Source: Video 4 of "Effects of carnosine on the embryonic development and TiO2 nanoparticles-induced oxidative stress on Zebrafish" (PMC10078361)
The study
The authors expose zebrafish (Danio rerio) embryos, from the blastula stage, to the dipeptide carnosine or to titanium dioxide nanoparticles in an acute embryo toxicity test lasting to 96 hours post fertilization (hpf). They then test what carnosine does in nanoparticle-exposed larvae.

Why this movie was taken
It belongs to a set filmed at 48 and 72 hpf in untreated controls and in 0.1, 1, 10 and 20 mM carnosine. This one is 0.1 mM carnosine, the lowest dose, at 72 hpf; no nanoparticles. Animals were kept one per well in 24-well plates at about 26 °C, with the solution replaced every 24 h, and observed with a binocular microscope and camera. Single view in transmitted light, with no fluorescent marker; colours are natural or optical. The genotype, frame interval and scale are not given. The "clideo.com" text is a video-editor watermark. The text does not say what each video was measured for.

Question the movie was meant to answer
What do the body form, heartbeat and any movement of a zebrafish look like at 72 hpf in 0.1 mM carnosine, and is anything abnormal visible?

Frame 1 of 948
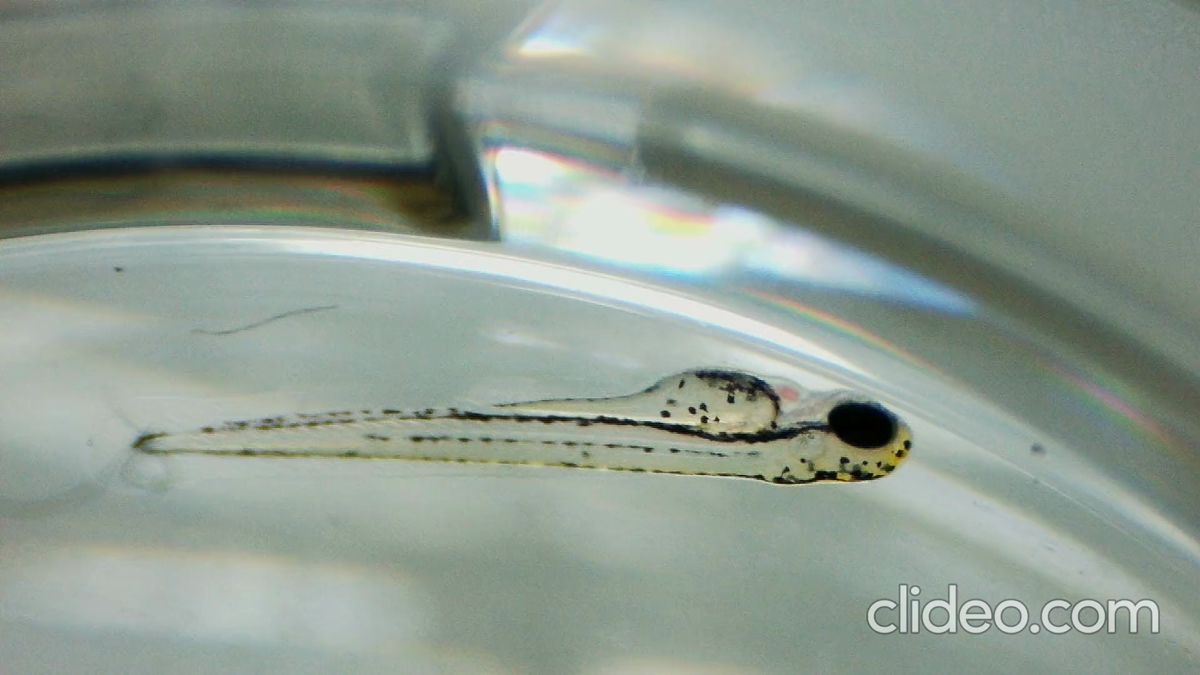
This is a hatched zebrafish larva, free of its chorion and lying on its side, at the stage when yolk still feeds the animal while its organs begin to work. Normally by 72 hpf, a two-chambered heart drives blood through the gills' forming arches and the trunk, segmented muscle powers swimming, and gas exchange is still largely through the skin. The experiment asks whether 0.1 mM carnosine, a histidine-containing dipeptide that buffers and scavenges oxidants, disturbs this programme; without the control alongside, the movie can show only whether this larva looks abnormal.

Its axis is straight from head to tail, with no evident curvature. The yolk persists as a rounded sac tapering into the yolk extension, so maternal reserves are not exhausted. Between yolk and eye, the heart appears as a small reddish patch, its tint probably from haemoglobin in the blood it holds, and the pericardial region is not obviously swollen. Neural crest-derived melanophores line the dorsal, lateral and ventral stripes and dot the yolk, yellow xanthophore pigment covers the head, and the retina is densely pigmented. The otic vesicle is visible behind the eye. One still frame cannot show heartbeat or movement.

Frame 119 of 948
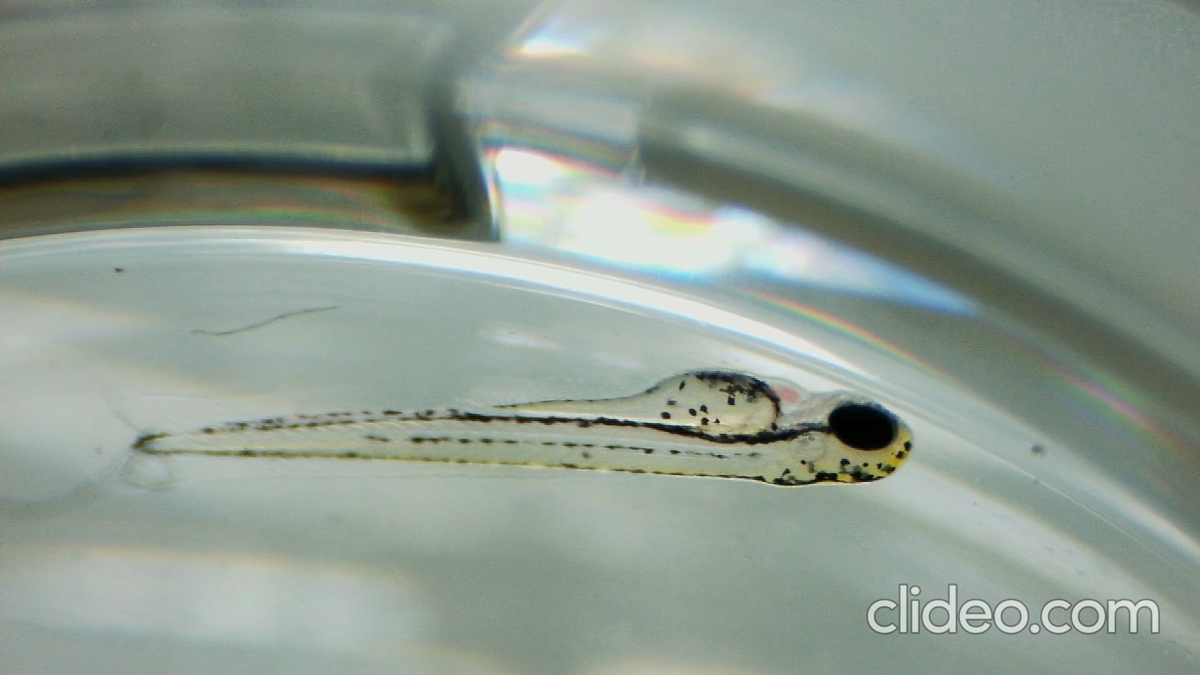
The heart beats steadily while the rest of the larva rests. The blood between yolk and eye alternates between a compact patch set forward and a paler spread against the yolk margin, about once every 5.4 frames, or some 22 beats since the start, with no missed beat. The two places brighten and fade in opposition, while the adjacent eye and yolk melanophores stay fixed. That is what a filling chamber beside an emptying one would do, so the patch against the yolk is probably atrium and inflow and the forward one probably ventricle, though no wall between them is resolved. The frame interval is unknown, so this is a rhythm and not yet a rate per minute; only every second frame was compared, so a beat of about 3.2 frames would look the same.

The trunk muscle produces no bend, and the head and tail hold their places. Stillness alone does not point to toxicity: in other work, larvae at 2–3 days swim in infrequent episodes (PMC7029186). No touch was given here, so the escape response remains untested. The pericardial region still shows no obvious swelling.

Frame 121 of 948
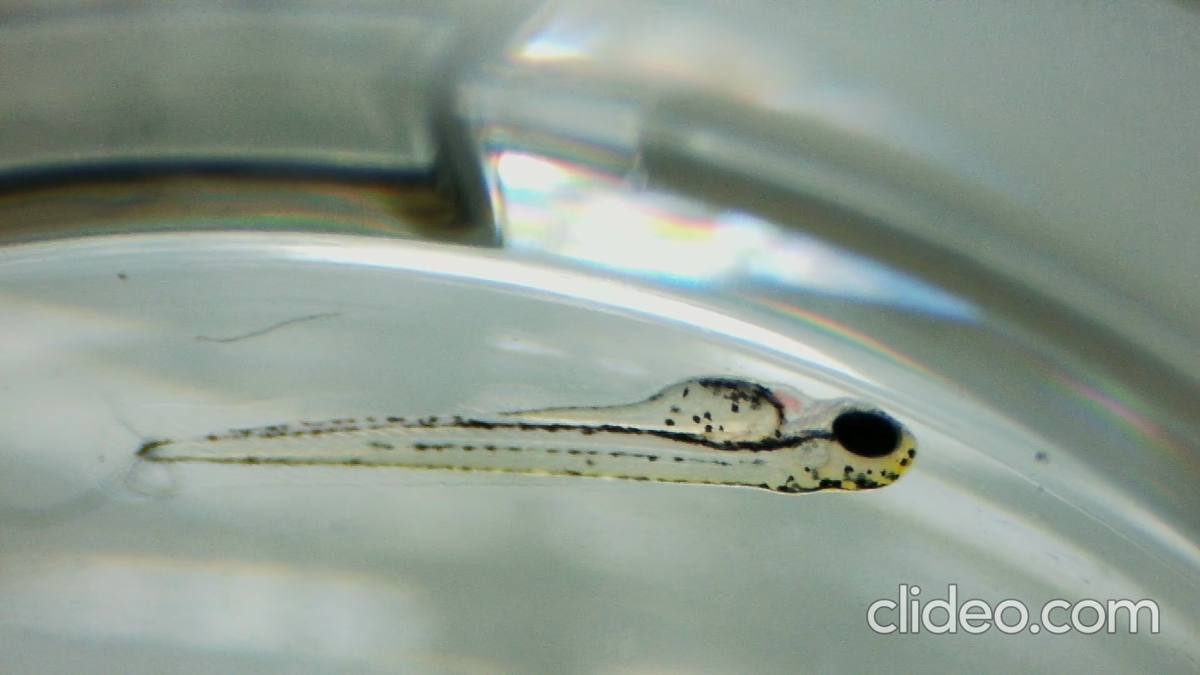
The heart is the only organ visibly working over this brief interval, and its blood has been redistributed within one beat. At first the reddish blood forms a patch set slightly forward of the yolk. Two frames later, a little over a third of a cycle at the rhythm followed so far, it is paler and reaches back to the yolk margin. Because the nearby yolk and eye keep their form, this is the same alternation as before and not a new event. Venous blood normally returns across the yolk into the atrium, so the spread toward the yolk probably shows atrial filling as the ventricle empties. Slight blur as the view shifts could soften the patch, and the chamber walls are not resolved.

The trunk muscle remains at rest: the larva's displacement, about one hundredth of its length, matches that of the debris and well wall around it, so the whole view moved and the animal did not swim. If the plate was jolted, no startle bend is seen.

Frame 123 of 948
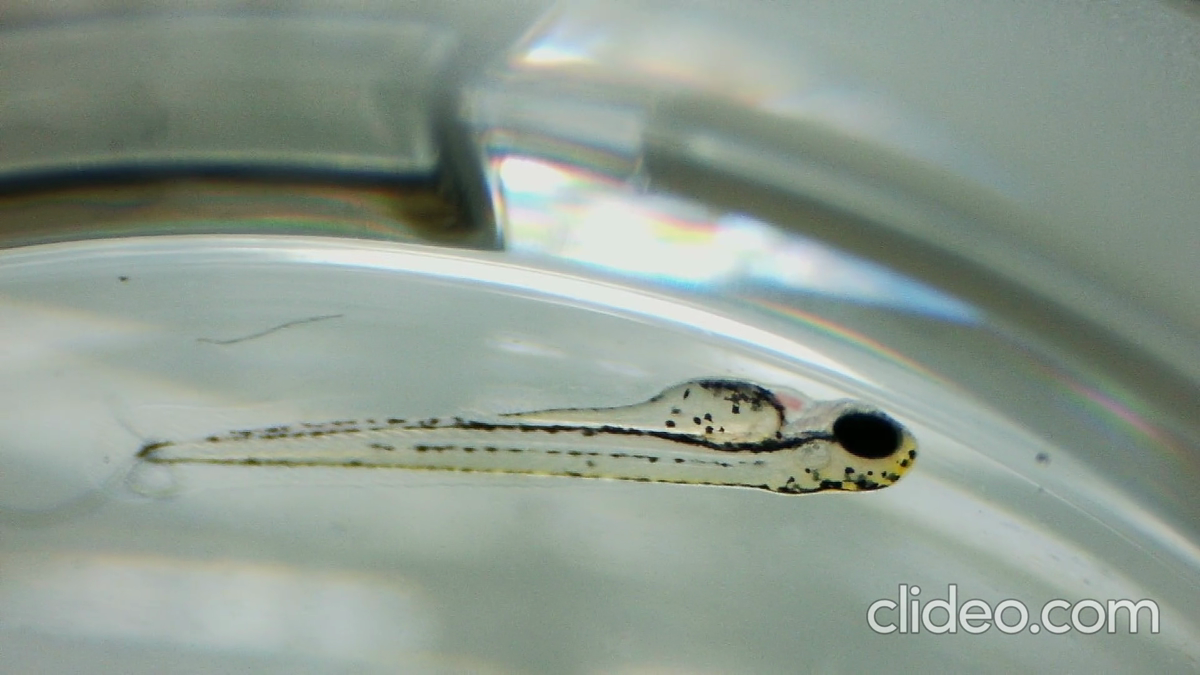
The heart continues its cycle while the rest of the larva stays at rest. The blood between yolk and eye is slightly more concentrated forward than in the previous, paler view, and less spread against the yolk margin. The two frames span a little over a third of a beat at the rhythm followed so far, and the change is within the range of one ordinary beat. It therefore fits the forward chamber refilling as the rear one empties, although two frames alone could not show a rhythm and the chamber walls are not resolved.

The trunk muscle shows no contraction: the axis stays straight from head to tail tip, and the melanophore stripes keep their spacing along the myotomes. The yolk and pericardial outlines also hold their form, so no oedema appears. Over so short an interval, this says only that the larva was between swimming bouts, not how active it is or whether 0.1 mM carnosine affects it.

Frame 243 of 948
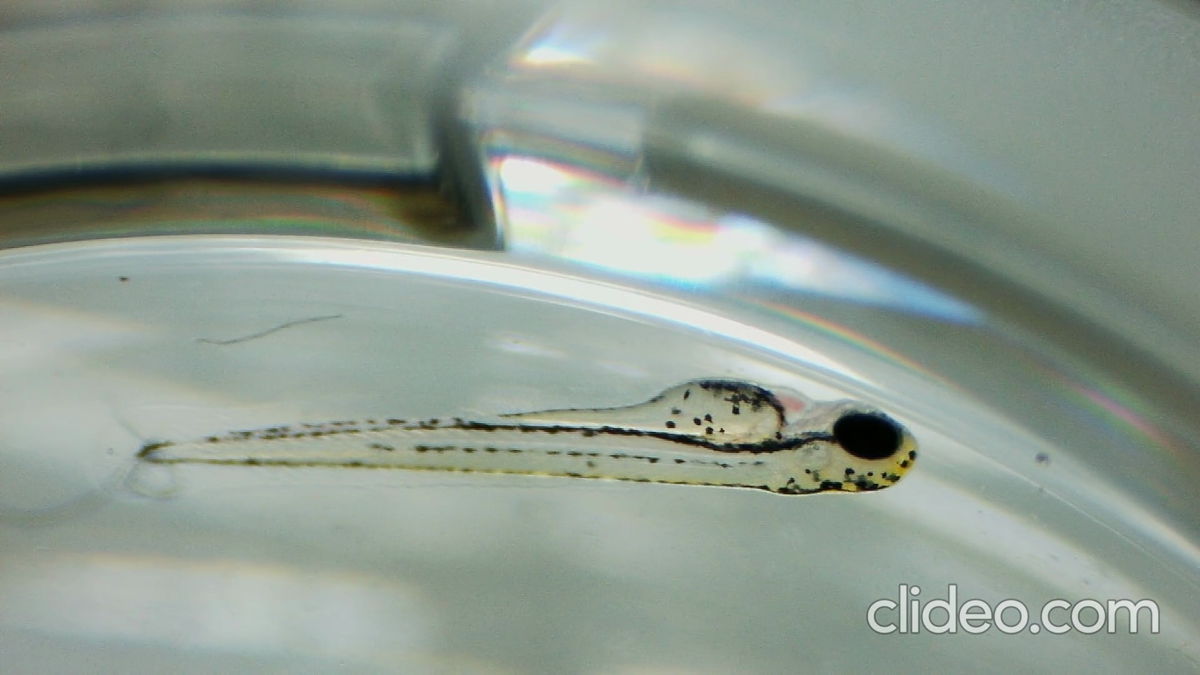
The heart keeps a regular beat throughout this longer interval, while the body muscle stays silent. The reddish blood between yolk and eye shifts between a patch against the yolk margin and a more compact one slightly farther forward, still about once every 5.4 frames and with no pause. In the current frame it lies a little forward. The two places keep alternating in opposition, with the neighbouring yolk melanophores and eye unchanged, which fits one beat of the probable atrium for each beat of the probable ventricle. Blood does not pool in either, so nothing suggests a failing pump. The steady rhythm also argues against a gross block between chambers, in which the ventricle would miss beats.

The trunk myotomes make no visible bend and the tail tip stays in place, so no swimming bout occurs. The pericardium and yolk keep their outlines, with no developing oedema. This remains compatible with a resting, normally formed larva, but without a frame interval or a control it cannot show whether 0.1 mM carnosine alters heart rate or activity.

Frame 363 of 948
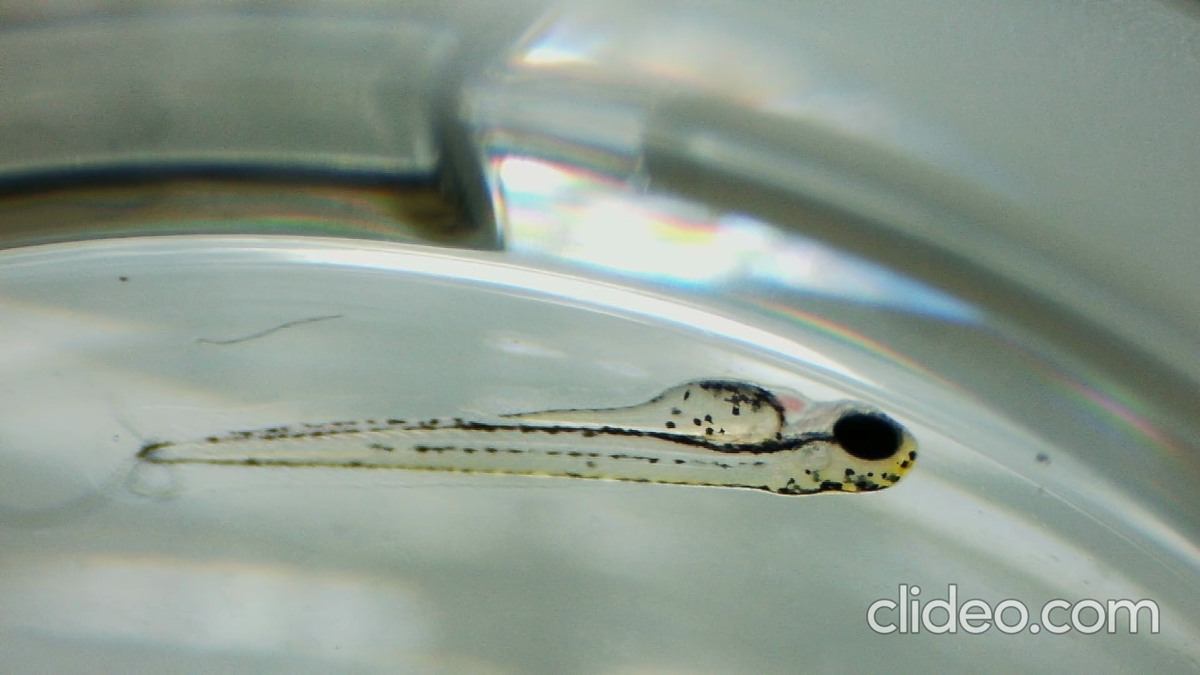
The heart goes on beating regularly while the larva stays in the same resting bout. The blood between yolk and eye alternates as before between a patch against the yolk margin and a rounder one slightly farther forward, about once every 5.4 to 5.5 frames, or some 22 beats in this interval with none missed. It ends in the forward position, near where it began, and the average tint does not build up or fade, so neither region is progressively filling or emptying. The rhythm is nearly unchanged from the previous interval.

The trunk muscle shows no bend, and the head and tail tip hold their places. The larva may simply be between spontaneous swimming bouts, and a touch would be needed to separate rest from impaired motor function. The yolk, pericardial outline and straight axis are unchanged, so no gross abnormality emerges at this dose in this animal.

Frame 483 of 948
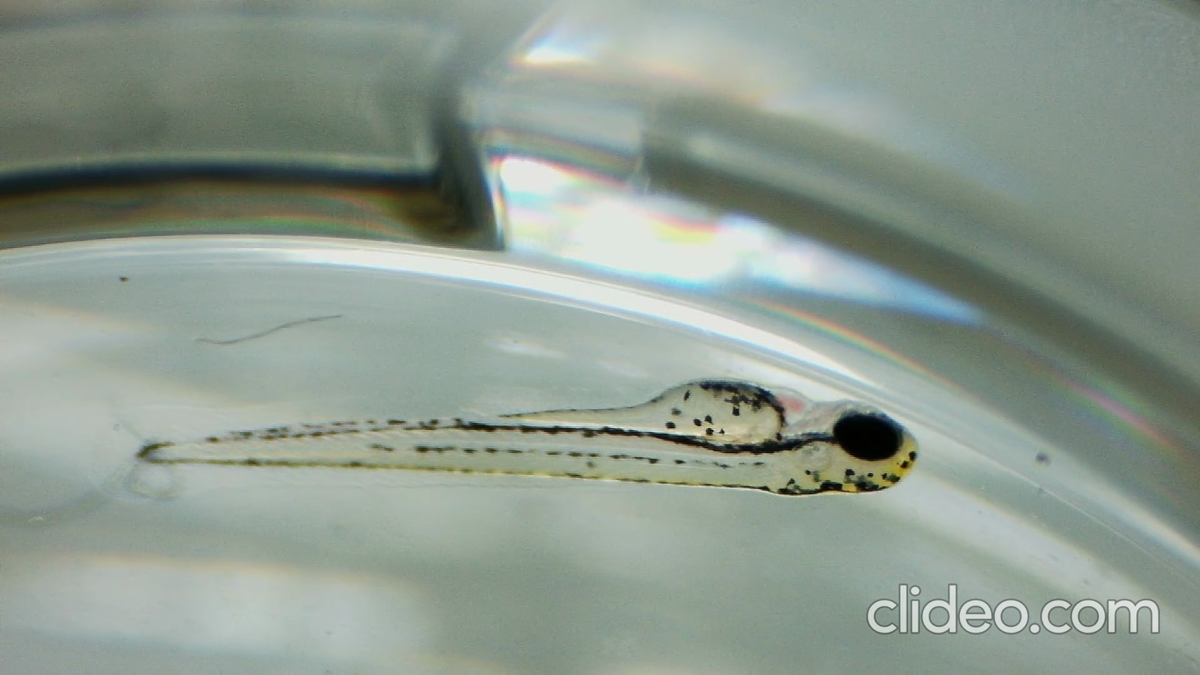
The heart keeps its regular beat and the larva stays at rest, with little else changing. The blood between yolk and eye still alternates between its two places about once every 5.5 frames, or some 22 beats, with no pause and no lasting pooling or emptying. Such even spacing is what a single dominant pacemaker would give; in other work it lies in a ring of Isl1-expressing cells at the junction where the veins enter the atrium (PMC3473062), which cannot be seen here.

The trunk myotomes show no bend, and the head and tail tip stay in place, so no swimming bout is seen. The eye also keeps its orientation, and no jaw movement is discernible. That need not mean delay: in other work, coordinated eye and jaw movements are only emerging around 72 hpf, and small ones would be hard to resolve here. The larva remains on its side, probably because its swim bladder has not yet inflated. The yolk and pericardial outlines are unchanged, so no oedema or other gross defect appears.

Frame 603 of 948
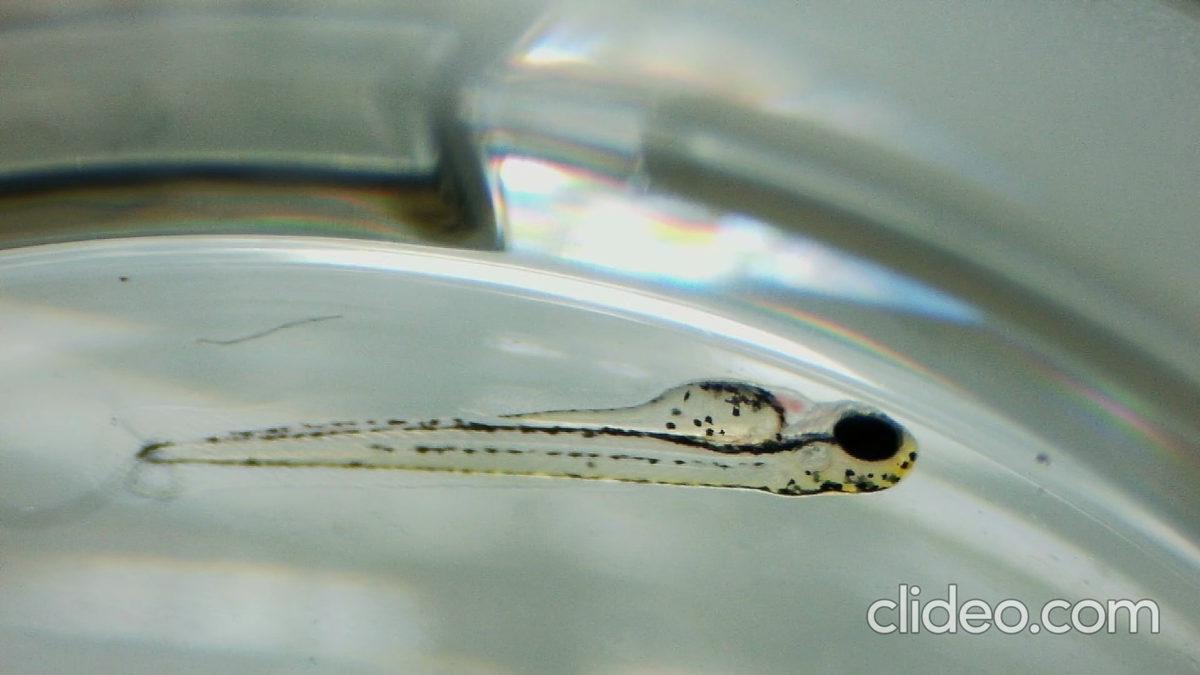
The heart still moves blood at an even rhythm while the larva stays in the same rest. The reddish blood lies now closer to the yolk margin and now a little farther forward, about once every 5.5 frames, with no missed beat and no progressive pooling or loss. This continues the earlier pattern of the two probable chambers filling and emptying in turn. The spacing between beats has hardly changed since the previous interval, so the animal shows no sudden slowing or arrest.

The trunk myotomes, eye and jaw show no discernible movement, and the tail tip stays in place, so no swimming bout is seen. The yolk melanophores also keep their shapes, with no visible clumping or spreading of pigment. In other work, such pigment responses usually take minutes, so this stability says little about carnosine. The straight axis and unswollen pericardium still show no gross abnormality.

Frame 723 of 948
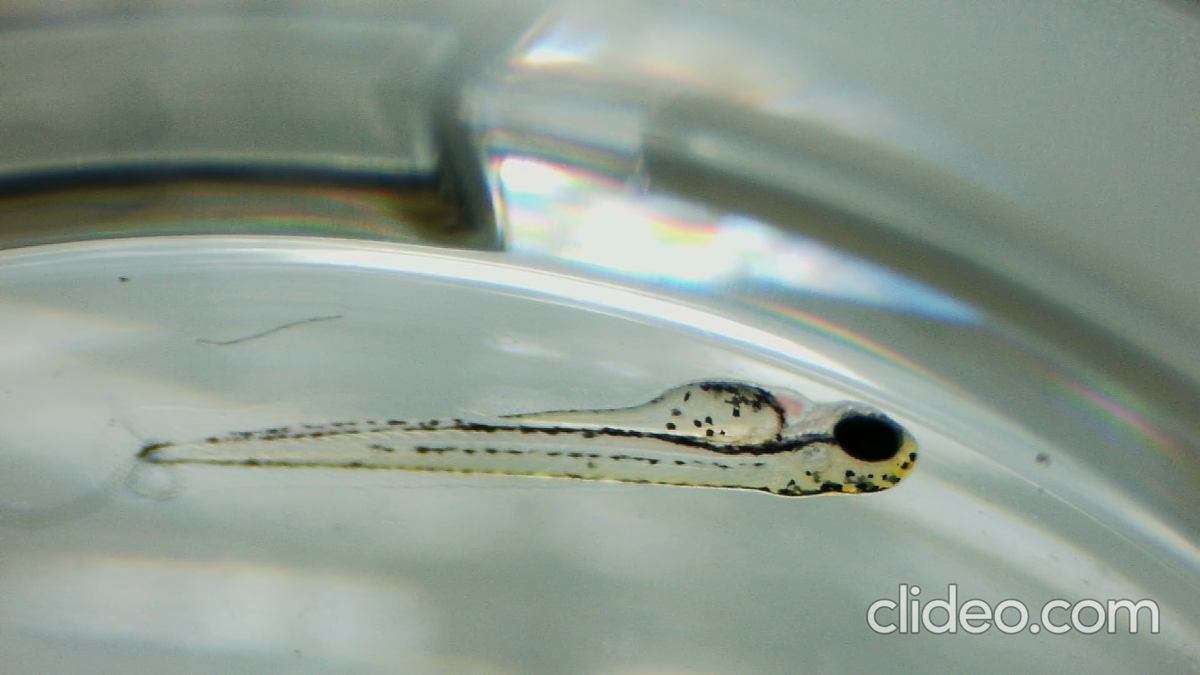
The heart keeps filling and emptying in an even rhythm, and the larva stays in the same rest. The blood lies close to the yolk margin and then forms a rounder patch slightly farther forward, about once every 5.5 frames, without pause, pooling or fading. The lasting red tint suggests that haemoglobin-bearing red cells still occupy the heart, but flow in the trunk vessels is not resolved, so circulation beyond the heart cannot be judged.

The trunk myotomes show no bend, and the tail tip, eye and jaw hold their places. Such rest need not starve the tissues: in other work, zebrafish larvae take up oxygen by diffusion through the skin and develop even when transport by the blood is reduced (PMC3925185), and at this age yolk still supplies nutrients. The yolk and pericardial outlines remain unchanged, with no oedema or other gross defect at this dose in this animal.

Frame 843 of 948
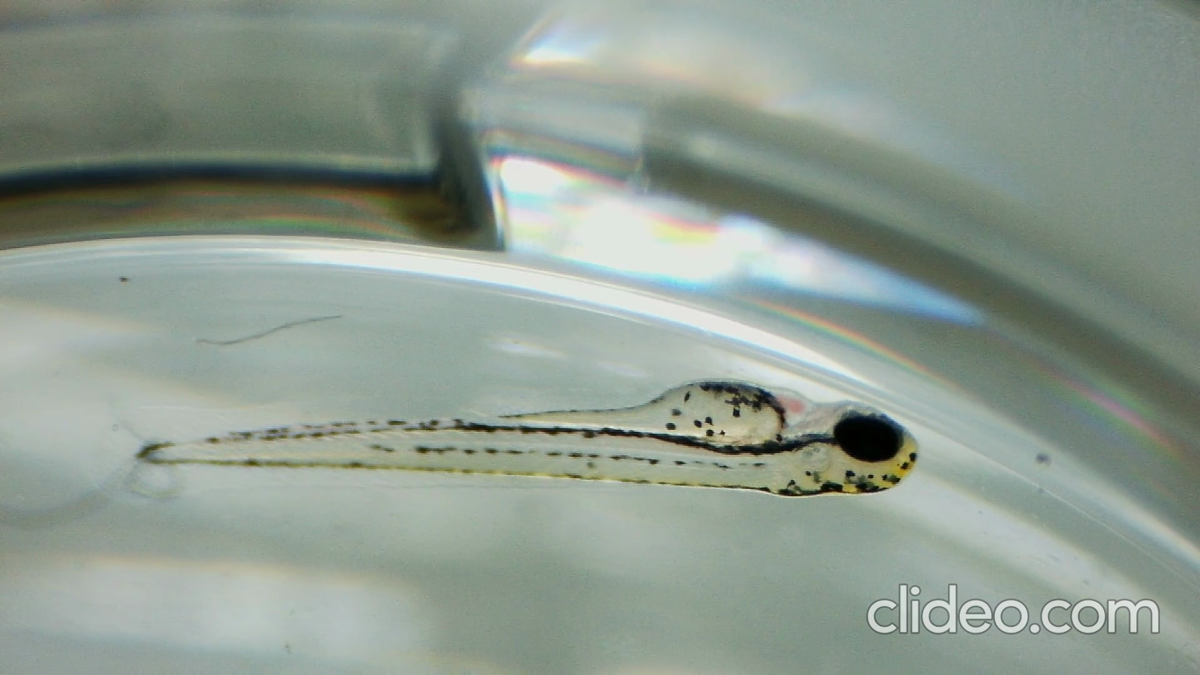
The heart keeps beating evenly while the body muscle stays silent. The blood between yolk and eye sits against the yolk margin and then a little farther forward, including now, about once every 5.6 frames, and it shows no trend toward pooling or paling. The two muscles can behave so differently because, as known from other work, pacemaker cells at the heart's inflow end drive the beat from within (PMC3473062), whereas the trunk myotomes contract only when spinal motor neurons fire. The regular beat therefore says little about whether the swimming circuit works.

The trunk, tail tip, eye and jaw show no discernible movement, so the larva remains at rest. The straight axis, yolk and unswollen pericardium are unchanged. This animal still shows no gross defect, but a subtle effect of 0.1 mM carnosine cannot be excluded.

